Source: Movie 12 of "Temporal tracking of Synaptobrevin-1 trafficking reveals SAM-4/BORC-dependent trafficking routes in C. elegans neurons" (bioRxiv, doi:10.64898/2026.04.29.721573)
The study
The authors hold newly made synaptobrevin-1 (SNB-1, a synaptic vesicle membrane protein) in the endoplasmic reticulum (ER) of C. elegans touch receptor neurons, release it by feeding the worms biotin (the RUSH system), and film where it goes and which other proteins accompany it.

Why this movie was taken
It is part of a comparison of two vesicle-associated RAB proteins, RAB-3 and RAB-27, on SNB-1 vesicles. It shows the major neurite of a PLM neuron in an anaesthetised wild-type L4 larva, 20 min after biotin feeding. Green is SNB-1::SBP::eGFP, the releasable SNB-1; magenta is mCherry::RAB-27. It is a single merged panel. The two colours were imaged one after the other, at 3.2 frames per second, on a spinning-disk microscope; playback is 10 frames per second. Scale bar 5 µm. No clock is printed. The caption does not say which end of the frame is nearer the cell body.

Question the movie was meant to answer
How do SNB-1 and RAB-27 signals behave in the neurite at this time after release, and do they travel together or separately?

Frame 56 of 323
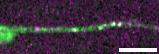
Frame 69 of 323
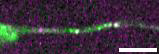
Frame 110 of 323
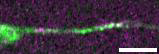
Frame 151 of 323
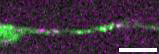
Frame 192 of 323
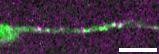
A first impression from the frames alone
Midway RAB-27 changes from moving independently of SNB-1 to moving with it. Tracking notes: RAB-27 joins the midway cluster by about frame 53 without clear SNB-1, stays behind as SNB-1 steps away in frames 90–110, lies on a compact SNB-1 spot from about frame 200, shifts with it in both directions in frames 233–267, and a double-labelled spot hops about 1.5 µm outward in frames 290–296. Inference: pause sites may be places where SNB-1 carriers acquire or become tethered to RAB-27 membrane, so joint travel follows pausing. RAB-27 identity is not continuous through every gap, so different carriers could give the same sequence.

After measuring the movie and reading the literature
Two vesicle proteins meet, part and sometimes co-travel
At one resting spot in a worm nerve fibre, two vesicle-linked proteins sit together, separate, meet again and hop away together, but whether resting there links them cannot be told from the few carriers seen to arrive and leave.

The question was whether RAB-27 at one midway stopping place along the PLM neurite changes from moving independently of newly released SNB-1 to moving with it, and whether pausing links the two. What follows concerns one site in one animal.

The test that would decide the mechanism did not decide it. Among outward SNB-1 runs, RAB-27 signal was detectable on 3 of 6 leaving the site and 1 of 10 approaching it (p=0.118). This leans the way the first reader proposed. Without allowing a one-frame lag it is 3 of 6 against 3 of 10, and RAB-27 relative to SNB-1 is no higher on leaving than on arriving. One of the three exits was also picked by its RAB-27 signal. The carriers are too few and none can be followed through the pause.

The individual events mostly stand. A RAB-27 carrier without detectable SNB-1 arrives in frames 46-51. At frame 90 SNB-1 steps 0.6 µm outward and RAB-27 stays; the two are within one pixel in only 10% of frames 88-118. In frames 233-268 both drift back 0.65 µm and forward again, r=0.96 against at most 0.18 for time-shuffled controls, while neighbouring spots stay put. In frames 290-295 a double-labelled spot hops 1.5 µm outward; none of 109 time-shifted controls matches it in both colours, though the path was chosen after seeing it. RAB-27 is lost from the source and gained at the destination, but SNB-1 does not rise there, and the peaks differ by 3-4 pixels in two frames.

The order claimed does not stand. The proteins already sit within one pixel in every frame from 1 to 89. The sequence is together, apart, together, and about 28 s of sharing the site ended in separation. In the one other RAB-27 movie, at steady state, a RAB-27 object is likewise apart, on an SNB-1 cluster, apart, and partly with it. In a RAB-3 movie a RAB-3-rich carrier joins a paused double-labelled spot that later sends out both RAB-3-rich and SNB-1-rich carriers.

The best account is a shared pause site visited by carriers of different make-up, perhaps including one longer-lived double-labelled object. The paper gives the population picture: about 6-8% of SNB-1 carriers carry RAB-27 and most RAB-27 carriers lack SNB-1. It counts only sloped lines. Shared pausing and partial co-travel of presynaptic carriers is known in mammalian axons. Left untested is acquisition during pausing; it needs simultaneous imaging of many sites, comparing RAB-27 on arriving and leaving SNB-1 carriers.

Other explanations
1. Pausing lets SNB-1 carriers acquire, or be tethered to, RAB-27 membrane (first reader). About 0.18. For: 3 of 6 exits against 1 of 10 arrivals with red at best lag; the joint hop; movie 14. Against: not significant, and 3 of 6 against 3 of 10 at zero lag; red/green ratio no higher on exit (about 0.25 against 0.27); 89 frames together ended in separation; one arrival (250-255) already carries weak red.
2. One long-lived double-labelled organelle drifts at the site and later hops off. About 0.12 alone; it could also be one of the carriers in the best explanation. For: r=0.96 joint drift, red lost from source and gained at destination. Against: red contrast falls 86->35 around the frame 90 split and recovers after another arrival.
3. Bleed-through or colour coupling. About 0.03. Against: ratio 0.04 on a bright SNB-1 run, RAB-27-only runs, and the frame 90-110 split. Not excluded for weak red (ratio 0.2-0.3) on single runs.
4. Drift or body movement. About 0.02. Against: neighbouring spots stay.
The sequential-imaging delay can shift moving spots by about 1-1.5 px at 1 µm/s if it is half a cycle (inference), so lag choice matters for the counts but not for the split of 4.5 px held for 20 frames.

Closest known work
Nearest: PMC3103415 (opened; Bury and Sabo 2011). In rat cortical axons, synaptic vesicle protein carriers and active-zone carriers sometimes move together, share pause sites, and pause more when the other is present. Same: two carrier types share pause sites and partly co-travel. Left as new here: RAB-27 with newly released SNB-1 in a living worm neuron, at one site, with repeated meeting and parting.
PMC11081264 (opened): synaptic vesicle proteins travel in heterogeneous carriers in C. elegans PLM; no RAB-27 pause-site events in the passages read. It cites Vasudevan 2023 on stationary cargo clusters, not opened.
PMC7873188 (opened): synaptic vesicle precursors pause at fixed sites, microtubule ends, in worm motor neurons; single colour.
PMC5132087 (abstract only): independently moving cargoes in cultured neurons.
Searches found no paper on RAB-27 acquisition during axonal pausing; titles and abstracts only.

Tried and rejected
Raw kymograph: body jumps near frames 43, 67, 155, 283 and 314; replaced by an aligned one. Green tracker tied to the red path: biased towards agreement; replaced by independent ridges, which fail in 157-200, so no claim is made there. RAB-27 hop at 265-269 (z=1.9; source red rose 48->74): not counted as an exit. My first draft said that most exits lack RAB-27; the count in a check does not support this and it is withdrawn. The automatic scan also gave RAB-27-only and inward runs that are near threshold; they were not used. The arrival-exit count has weak points: thresholds were set on shuffled data at the 90% level, run 49-73 overlaps 54-56 and 60-65 in time, so arrivals may be fewer than 10, and the frame 292-294 exit was selected from its red signal, which favours the first reader's view.

